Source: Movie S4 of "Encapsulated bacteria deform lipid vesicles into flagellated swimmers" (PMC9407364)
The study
The authors enclose a smooth-swimming Escherichia coli strain (AD83, cheY deleted, constitutively expressing eGFP) in giant unilamellar vesicles of POPC lipid, made by the inverted emulsion method. Slow evaporation of the outer solution can be used to deflate the vesicles. They examine how the swimming cells and the membrane affect each other.

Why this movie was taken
It records one of the rarer tube shapes, a lipid membrane tube split into two subtubes that meet at a junction, with bacteria inside the subtubes. Single grey-scale fluorescence panel at high magnification; the signal is most likely the membrane dye DiIC18 (0.5 mol%), though the legend does not name the channel. The vesicle body is not identified in the view. Scale bar 5 µm. Playback is slowed 10x; high-magnification movies in this study were generally recorded at 400 frames per second for 2 to 5 s, but the exact timing here is not given and many frames in the file are repeats. No clock is printed.

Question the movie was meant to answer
How do the split tube, its junction and the enclosed cells behave over time?

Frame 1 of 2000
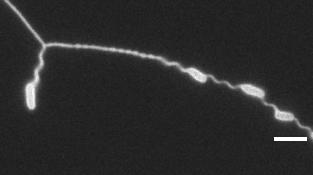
The system is a lipid nanotube occupied by swimming bacteria. Each *E. coli* rotates helical flagella that normally bundle behind the cell and push it forward; without CheY, the motors cannot be signalled to reverse, so the cell does not tumble. In a deflated vesicle with spare membrane, a cell pushing on the bilayer can draw out a tube, while membrane tension and bending stiffness pull it back. The movie probes how that contest plays out when a tube is split and several cells load it.

Here, three tube segments meet at a Y-junction. One cell caps the short branch, and at least three cells sit in single file along the long branch, with another probably at the field edge. The membrane, probably marked by DiIC18, fits closely around each body, though eGFP could contribute to the signal. Beside the cells the tube is wavy, with a repeat of roughly 2.4 µm, close to the 2.5 µm flagellar pitch measured in a K-12 strain carrying normal flagellin [PMC7522084], so bundles are probably wrapped in membrane there. The cell-free segment is straight, as expected for a tube under tension, and it may lead to the unseen vesicle. The junction's angles are roughly 105–130°, near the 120° expected if three similar tensions balance. A single frame cannot show whether the flagella are turning or the cells advancing.

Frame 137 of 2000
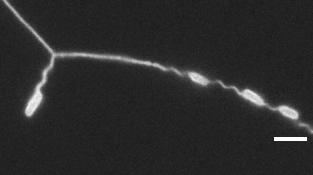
The flagella are turning: the cell at the tip of the short branch tilts and straightens against its tube, often within four frames, while the waves behind it change phase. The body's tilt follows the phase of the wave, so the rotating, membrane-wrapped bundle probably swings the body, with slower counter-rotation perhaps adding to it. On the long branch, the waves beside the first and middle cells run in the same sense relative to those bodies' outer ends as behind the short-branch cell, whose bundle can only lie on the junction side. Their bundles therefore probably also trail toward the junction, pushing outward. The order of the file is unchanged.

The junction meanwhile migrates about 2 µm, almost along the axis of the cell-free segment, moving faster early and then slowing. That segment's visible part lengthens by about 2 µm, while the stretch from the junction to the first long-branch cell shortens by about 1.3 µm. The short branch stays near 10 µm as its cell advances about 1 µm. Because the first long-branch cell barely shifts, drift of the whole structure cannot explain this. Probably the two branches together outpull the cell-free tube, and the fluid bilayer lets the junction slide by redistributing lipid between segments while keeping its Y shape. Slow relaxation of an earlier imbalance would look similar.

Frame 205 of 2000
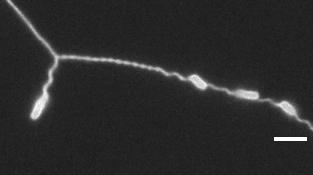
The pull on the junction stays unbalanced: the junction creeps about 0.7 µm further along the cell-free segment's axis, slowly at first and faster in the second half, and keeps its Y shape. The short branch stays near 10 µm, so its cell moves with the junction rather than lengthening its own tube. The renewed pace fits a continuing pull by the branches better than an earlier imbalance simply decaying.

The middle cell of the three on the long branch moves steadily about 1 µm toward the junction; the third follows by about 0.4 µm, and the first barely shifts along the tube. The cells are therefore not fixed at set spacings. Because the middle cell's bundle probably pushes it outward, its inward slide suggests that drag, tube tension or local membrane flow can overcome its thrust.

Motors keep turning, as body tilts continue to change. Fine ripples come and go well ahead of the first cell, toward the junction. They are about 1.2 µm apart, half the repeat of the waves beside the cells, and no similar repeat stands out on the cell-free tube. They are therefore probably a faint helical wave transmitted from flagella rather than tube undulations in general, though focus and motion blur affect their visibility.

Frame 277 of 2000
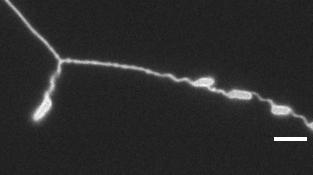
The long-branch cells now move in opposite directions along the same tube. The first cell slides about 1 µm away from the junction, while the middle, third and edge cells shift toward it. The gap between the first two bodies therefore shrinks by about 2 µm, mostly late in the interval, while the middle-to-third spacing hardly changes. Uniform membrane flow or drift cannot explain this. The waves on the first cell's junction side keep their earlier sense, so its bundle probably still drives it outward. The waves behind the middle cell lose a clear direction, so that cell may be sliding back on weakened thrust, or be carried by local lipid flow.

As the gap closes, the first body swings off the tube axis, with membrane leaving its flank rather than its far pole; torque from its own bundle or crowding by its neighbour's could do this.

The junction advances another 0.8 µm or so at a fairly even pace. Both the short branch and the junction-to-first-cell stretch nearly keep their lengths, so the cell-free tube again supplies the extension.

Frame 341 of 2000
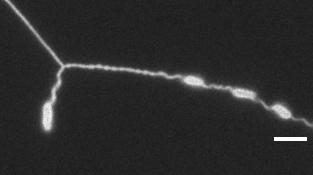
The crowded pair on the long branch separates, reversing the last interval's approach. The first cell realigns with the tube, slides about 1.5 µm toward the junction, mostly early and with one brief outward step, while the middle cell shifts about 0.5 µm outward and then holds. Loss of CheY does not by itself forbid such a turnaround: in swarms, jammed *cheY*-deleted cells can back up without motor switching when the bundle rolls to the other pole [PMC7326100]. Here, however, the waves on the first cell's junction side keep their earlier sense, so its bundle has probably not changed ends. More likely, a crowded, off-axis body is unstable: as it swings back into line, tube tension and contact between flagella or bodies push the pair apart against the first cell's thrust. The third cell barely moves, so the effect is local, though the edge cell leaves view.

The junction keeps creeping, about 0.8 µm, still roughly along the cell-free tube's axis, so the pull remains unbalanced. The short branch stays near 10 µm as its cell tilts and straightens repeatedly, consistent with continued motor rotation. With the first cell and junction converging, the stretch between them loses about 2 µm, its lipid presumably flowing into neighbouring segments.

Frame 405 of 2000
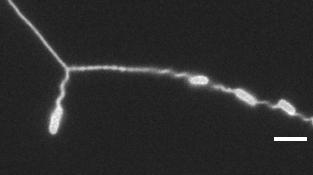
The long-branch cells settle into a near-steady file: the separated first and middle cells neither close up nor part, and all three keep their spacing to within about 0.5 µm, roughly the size of their wobble. This holding pattern suggests thrust, drag and contact are nearly balanced among neighbours, and the pair's earlier separation was probably a short-lived response to crowding.

The junction creeps steadily, about 0.9 µm, but the stretch to the first cell now stays near 20 µm and the short branch near 10 µm. Late on, all three long-branch cells and the short-branch cell also shift slightly the same way. So part of the creep may be the whole network being carried, by flow or by outer cells pulling, with the cell-free tube lengthening.

The short-branch cell's tilt changes many times, in step with the membrane wave behind it. That wave reaches the junction and bends the arm's local exit angle. Junction angles therefore partly report bundle phase, making them a weaker gauge of tension balance than I first implied.

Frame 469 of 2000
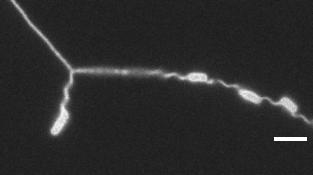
The junction keeps migrating, about 0.8 µm further, between the axes of the cell-free tube and the long branch, but the whole network is not carried with it. The first cell stays put to within its wobble, so the stretch from the junction to it resumes shortening, by about 1 µm. This weakens my suggestion of bulk transport and favours lipid redistributing between tubes.

The holding pattern was temporary: the middle cell slides about 0.7 µm outward, mostly later in the interval, widening the gap behind it and slightly closing on the third. Its own thrust or local membrane flow could move it.

The short-branch cell leans and straightens many times, with its tube sometimes joining at a flank, as expected if a rotating off-axis bundle swings the body. Compared at similar tilts, this cell has moved with the junction. A blur appears in the shortening segment near the first cell and spreads inward to reach the junction, while the cell-free tube stays sharp. A slow bend carrying this segment out of focus would spread like this, and fine beads remain visible within the blur; flagella-driven vibration is also possible.

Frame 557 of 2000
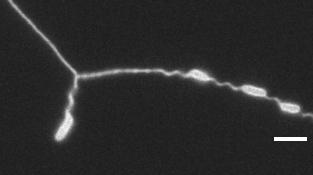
The junction keeps yielding to the same unbalanced pull, moving about 1 µm along the cell-free tube's axis at a fairly steady rate. Compared at matching tilts, the short-branch cell has moved with it and its branch stays near 10 µm, so the cell-free tube supplies the extra length. On the long branch, the middle and third cells move outward together by about 0.6 µm, keeping their spacing, while the first cell gains only about 0.2 µm. The stretch from the junction to the first cell therefore loses only about 0.4 µm. Lipid redistribution still explains why the junction gains on the first cell, but the outer cells are probably also being pulled or swimming outward.

The stretch toward the junction also stops blurring: it sharpens from the junction outward and then holds a gentle arch, while waves persist within about 4 µm of the first cell. Because body tilts keep changing, the motors have not stalled. Either the transmitted vibration faded or the tube returned to focus, so my link between blur and vibration remains unproven. The arch suggests that thrust, fluid drag or torque from the cells bends the tube sideways faster than tension straightens it.

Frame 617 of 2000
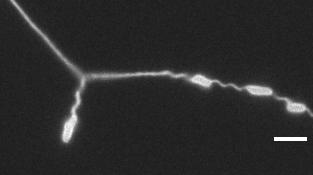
The network is now carried outward along the long branch while that branch straightens. The junction moves about 0.9 µm, almost half of it in a late step, and heads slightly more along the long branch than the cell-free tube, which is swept sideways. The middle and third cells travel 0.5–0.6 µm and the short-branch cell nearly 0.9 µm the same way, with spacings kept, so bulk transport deserves more weight than I gave it. Outer cells may be pulling, or the surrounding fluid may be flowing.

The first cell moves outward about as far, 0.5 µm, but also sinks some 0.6 µm sideways, toward the line joining its neighbours, as the arch flattens. Tension therefore probably overtakes the bending forces. The stretch to the junction loses only about 0.4 µm.

The short-branch cell leans and straightens repeatedly, sometimes within four frames, as its tube's wave changes phase; this is expected of continued motor rotation. Blur returns late at the junction and in both longer arms beside it, from vibration or movement out of focus.

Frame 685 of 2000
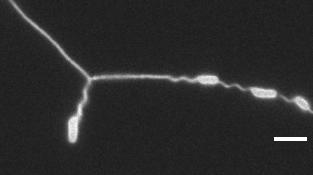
The long branch keeps being pulled outward, with the cell-free tube paying out membrane. The junction travels about 0.9 µm at a fairly steady pace, now almost exactly along the long branch. The first, middle and third cells move a comparable 0.6–0.8 µm outward, their spacings kept to within wobble. The junction-to-first-cell stretch therefore stays near 18 µm, further evidence of collective transport.

The cell-free tube's visible part lengthens by about 0.7 µm without shifting outward where it leaves view, which argues against whole-field drift. Outer cells or fluid flow could supply the pull. That tube also ends gently bowed, so it is not uniformly taut; viscous drag may delay its straightening.

The short-branch cell keeps changing tilt, ending with its tube joined at a flank, so its motors probably keep turning. Beside the junction, the blurred long-branch tube gradually sharpens, through weaker vibration or a return to focus.

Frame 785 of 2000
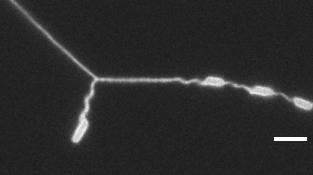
The first and middle long-branch cells close up again, so the collective outward transport of the last two intervals breaks down. For roughly the first half, the file nearly holds position while the first cell tips off-axis with its tube joined at a flank. The middle cell then shifts about 0.9 µm inward in a short burst and partly recovers, as the first slides about 0.7 µm outward and swings back toward the tube line. Their spacing drops by over 1 µm. The third cell barely moves, which argues against a steady pull from outer cells. Local thrust, or flagellar contact between the pair, more likely drives this.

The junction creeps throughout, somewhat faster late, about 0.9 µm in all along the long branch, keeping the stretch to the first cell near 18 µm. Both this stretch and the cell-free tube end straighter, consistent with tension removing bends. The short-branch cell moves with the junction and keeps changing tilt, so its motors probably still turn.

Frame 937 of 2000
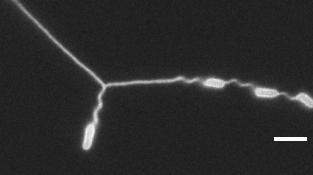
The first and middle long-branch cells spring apart again, then slowly re-close. Early on, the first slides about 1 µm toward the junction as the middle moves about 0.8 µm outward. The first then creeps back out by about 0.8 µm while the middle mostly holds, leaving their spacing only about 0.8 µm wider than at the start. This repeats the earlier fast separation after crowding, favouring contact between bodies or flagella as its trigger. The slow outward creep suits a bundle trailing toward the junction, as the first cell's waves continue to suggest, although lipid flow could also carry this cell. Both bodies keep changing tilt, so their motors probably still turn.

The junction moves about 1.6 µm, at a steady pace until a brief late pause and a faster final step, and heads back along the cell-free tube's axis. The short-branch cell goes with it at a branch length near 10 µm. Because the first cell ends almost where it began, its stretch to the junction shortens by about 1.3 µm, favouring lipid redistribution over collective transport.

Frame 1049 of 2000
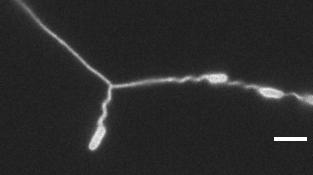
The junction keeps yielding outward, now almost directly along the long branch, creeping about 1 µm at a fairly steady rate. The short-branch cell travels with it and its branch stays near 10 µm. The middle cell moves out about 0.6 µm early and then holds, which reopens the pair's spacing; late on the first cell shifts about 0.5 µm outward, and the pair begins to close once more. The cell-free tube lengthens by about 0.5 µm and is swept sideways, ending bent, which suits collective pull or flow with weak local straightening better than tension alone.

The first cell also shifts about 0.6 µm sideways, rebuilding the arch with its tube leaving a flank; torque from its off-axis bundle probably pushes it there. Mid-interval, the stretch leading to it blurs while the junction and cell stay sharp, then largely clears. A vibrating tube held at both ends would look like this, though an arch out of focus could too. The short-branch cell keeps changing tilt, so its motors probably still turn.

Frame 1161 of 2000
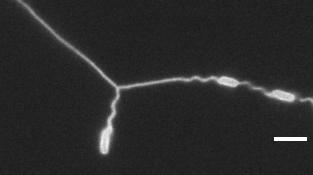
The long-branch file moves outward again, but its cells advance in turn rather than as one block. The first cell shifts early while the middle and third dip slightly inward, briefly narrowing the pair's spacing to about 7.5 µm. The middle cell then springs outward by more than 1 µm and restores the spacing to nearly 9 µm, and the first moves again late; over the interval each gains 1.7–2 µm. This is another approach and separation, but the first cell does not recoil, so the middle cell's own thrust or its push against its neighbour can open the gap. The third cell leaves view outward, and a shared pull or membrane flow probably adds to the advance.

The junction follows only about 1.2 µm, so its stretch to the first cell lengthens by about 0.5 µm, a reversal of the earlier shortening. The cell-free tube pays out about 0.9 µm, while the short branch stays near 10 µm.

The first cell's tube attaches at one flank, then the opposite flank. This is expected of an off-axis body rotating about its tube, so the sideways shift I attributed to a torque push was probably partly rotation phase. The short-branch cell's repeated tilting also fits active motors.

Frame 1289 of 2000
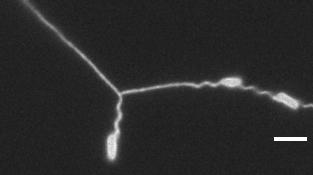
The first and middle long-branch cells crowd together, then spring apart again. The first moves about 1.3 µm outward as the middle gives up a brief outward step, closing their spacing from about 8.6 to below 7 µm. The first then slides back about 1 µm and recovers almost half of that slowly. This recurring rebound strengthens the case for contact between bodies or flagella, while the return outward again suits the first cell's own thrust.

During the approach the first cell drops about 0.8 µm sideways and the arch flattens. It returns as the tube switches from one flank to the other, so rotation about the tube probably explains part of this swing. The stretch toward the junction then blurs briefly, from vibration or defocus.

The junction advances about 1 µm, turning more toward the short branch, whose repeatedly tilting cell keeps pace at about 10 µm. The middle cell's similar net shift suggests partial collective transport. The cell-free tube pivots and straightens, so its near-constant visible length cannot tell whether it paid out membrane.

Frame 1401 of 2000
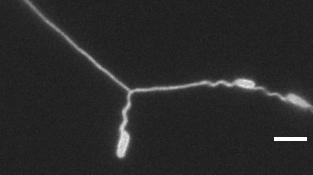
The outward pull along the long branch wins again, with the cells leading and the junction following. The middle cell gains about 0.8 µm at once and then more slowly, about 1.4 µm in all, while the first moves steadily outward by about 2 µm, mostly in the first two-thirds. The stretch behind them lengthens by almost 1 µm by mid-interval, while the junction hardly moves at first; the junction then advances steadily, about 1.4 µm in all along the long branch, and the stretch stops lengthening. Such a lag is expected if file movement loads the tube and drag or lipid flow delays the junction's response. A synchronous push by bulk fluid fits less well, though it could contribute.

The pair's spacing narrows gradually by about 0.6 µm, so the cells advance together without a sharp crowding and rebound. The cell-free tube's visible part lengthens by about 0.7 µm as it swings sideways. Its angle with the long branch stays near 133°, so the junction's movement does not come with a clear change in the balance of tube tensions.

The short branch stays near 10 µm. Its cell leans repeatedly and its tube switches flanks, consistent with continued motor rotation.

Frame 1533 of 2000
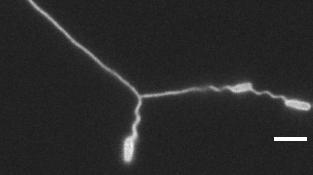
The unbalanced pull now shortens the long branch from its inner end instead of carrying its cells outward. The junction moves about 1.8 µm, most of it in the first half, between the axes of the long branch and the cell-free tube. Meanwhile the first and middle cells hold their places along the tube, although the first sinks about 0.7 µm sideways. The stretch between junction and first cell loses about 2 µm while the cell-free tube's visible part gains over 1 µm, again favouring lipid redistribution over collective transport.

Late on, the first cell's body briefly looks foreshortened and blurred, then recovers. It probably tips out of the focal plane, supporting rotation about the tube in three dimensions.

The short-branch cell keeps pace at about 10 µm, its tilt flicking between upright and leaning, so its motors probably still turn. The cell-free tube bends near the junction, straightens and bends again, but averaged over several micrometres its angle with the long branch stays near 133°. The Y therefore slides with almost the same shape, and local bends say little about tension.

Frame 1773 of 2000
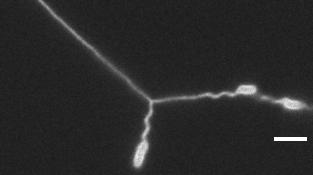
The junction and the long-branch cells now converge from both ends. The junction moves about 1.7 µm between the axes of the cell-free tube and long branch, in an early step and a later advance separated by a pause. Such uneven yielding suggests load builds against drag until lipid flows. The first cell dips inward early, then ends about 0.5 µm further out, so its stretch to the junction loses about 1 µm, again favouring lipid redistribution.

The pair crowds twice. Mid-interval their spacing drops by about 1 µm as the first moves outward and the middle inward, and it soon recovers. Late on, the middle cell moves over 1 µm inward while the junction advances, bringing the pair to about 7 µm apart. These opposite movements rule out uniform transport, and the recovery adds another short separation after crowding. The middle cell's tapered, blurred image at the end suggests it has tipped out of focus; no second rebound has followed yet.

The first cell's tilt keeps reversing, consistent with active motors. The short-branch cell's tilt flickers too, at an unchanged 10 µm branch length. The cell-free tube straightens and sweeps sideways, so its roughly 0.7 µm visible gain may underestimate the membrane it supplied.

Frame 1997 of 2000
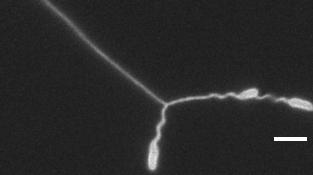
The crowded first and middle long-branch cells now separate in another rebound. Early on, the first slides about 0.7 µm toward the junction as the middle moves about 0.5 µm outward. Their spacing opens from about 7 to 8.5 µm, narrows briefly and recovers, then partly closes when the first moves out late. Recurrence favours contact between bodies or flagella as the trigger. The middle cell regains its full rod outline, supporting an earlier tip out of focus.

The junction advances about 2 µm at a fairly steady pace, nearer the long branch's axis than the cell-free tube's. The stretch to the first cell loses about 1.6 µm, mostly early, as the cell-free tube gains about 1 µm, again fitting lipid redistribution. Late on, junction and first cell move outward together.

The short-branch cell's tilt still follows its tube's wave at a branch length near 10 µm, so its motors probably still turn. The Y persists throughout, but the stretch from the junction to the first cell's centre has shrunk to about 12.5 µm from about 23 µm at the start: the junction is mobile and has not reached balance.

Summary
Smooth-swimming *E. coli* work inside a branched lipid tube. Their motors probably turn membrane-wrapped flagellar bundles, which makes the tube beside each cell wavy, with a repeat near 2.4 µm. The short-branch body tilts in step with the wave behind it. Thrust and drag act against membrane tension, while the fluid bilayer lets lipid move between segments.

No clock is printed, so I give frame numbers. From frame 1 to 1997 the Y-junction migrates about 20 µm, roughly toward the long branch, with only modest changes of pace. The short branch stays near 10 µm as its cell travels with the junction. The first long-branch cell moves only about 8 µm outward, so its stretch to the junction shortens by about 11 µm, while the visible cell-free tube gains about 15 µm. Together those two stretches grow only from about 32 to 36 µm, so the short branch mainly slides along the other two. Carriage of several cells together, as around frames 617–685 and 1289–1401, alternates with lipid redistribution between arms, as in 1401–1533. Neighbouring first and middle cells also crowd and separate repeatedly. The third cell leaves view shortly before frame 1161.

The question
The movie answers this partly. The split persists: a three-armed junction is present in every frame examined, and no arm merges or breaks. The junction slides throughout, as frames 1, 405, 685, 1289 and 1997 show, and it has not reached balance by the end. It keeps a similar shape, with about 130° between the cell-free tube and long branch and about 107° between the two branches. Body tilting in both subtubes indicates that the cells stay active. The short-branch cell never outruns its junction, whereas long-branch cells slide both ways along their tube (frames 205–341 and 785–937).

The movie does not show how the split formed or what drives the migration. The vesicle and outer cells are out of view, and external flow cannot be excluded. The waves suggest that the bundles trail toward the junction and push outward, but this is inferred by comparison with the short-branch cell, because sampled waves can appear to run backward.

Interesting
1. The first and middle cells sit about 8.6 µm apart for much of the movie, but approach and separate at least six times (closest near frames 270, 775, 1065, 1210, 1640 and 1777), usually recovering quickly. Contact between bodies or flagella may repel them. Jammed *cheY*-deleted cells can also back up without motor switching when the bundle changes poles [PMC7326100], but the waves beside the first cell keep the same sense, which argues against that here. I am confident of the pattern, less so of the cause. Labelled flagella, or non-motile neighbours, would test it.

2. The short branch keeps its length while the junction moves about 20 µm. Its tube behind the body is about 6 µm, similar to a flagellar bundle, and its waves reach the junction. The junction may therefore sit near the bundle's end. This is a guess; flagellar labelling and strains with shorter flagella would test it.

3. Faint ripples about 1.2 µm apart, half the wave repeat, reach far along the long branch toward the junction in the first third of the movie, while no such repeat stands out on the cell-free tube. A weak helical wave may be transmitted well beyond the first cell's bundle, or a long flagellum may extend there. I have low confidence; labelled flagella and focal stacks would separate these.

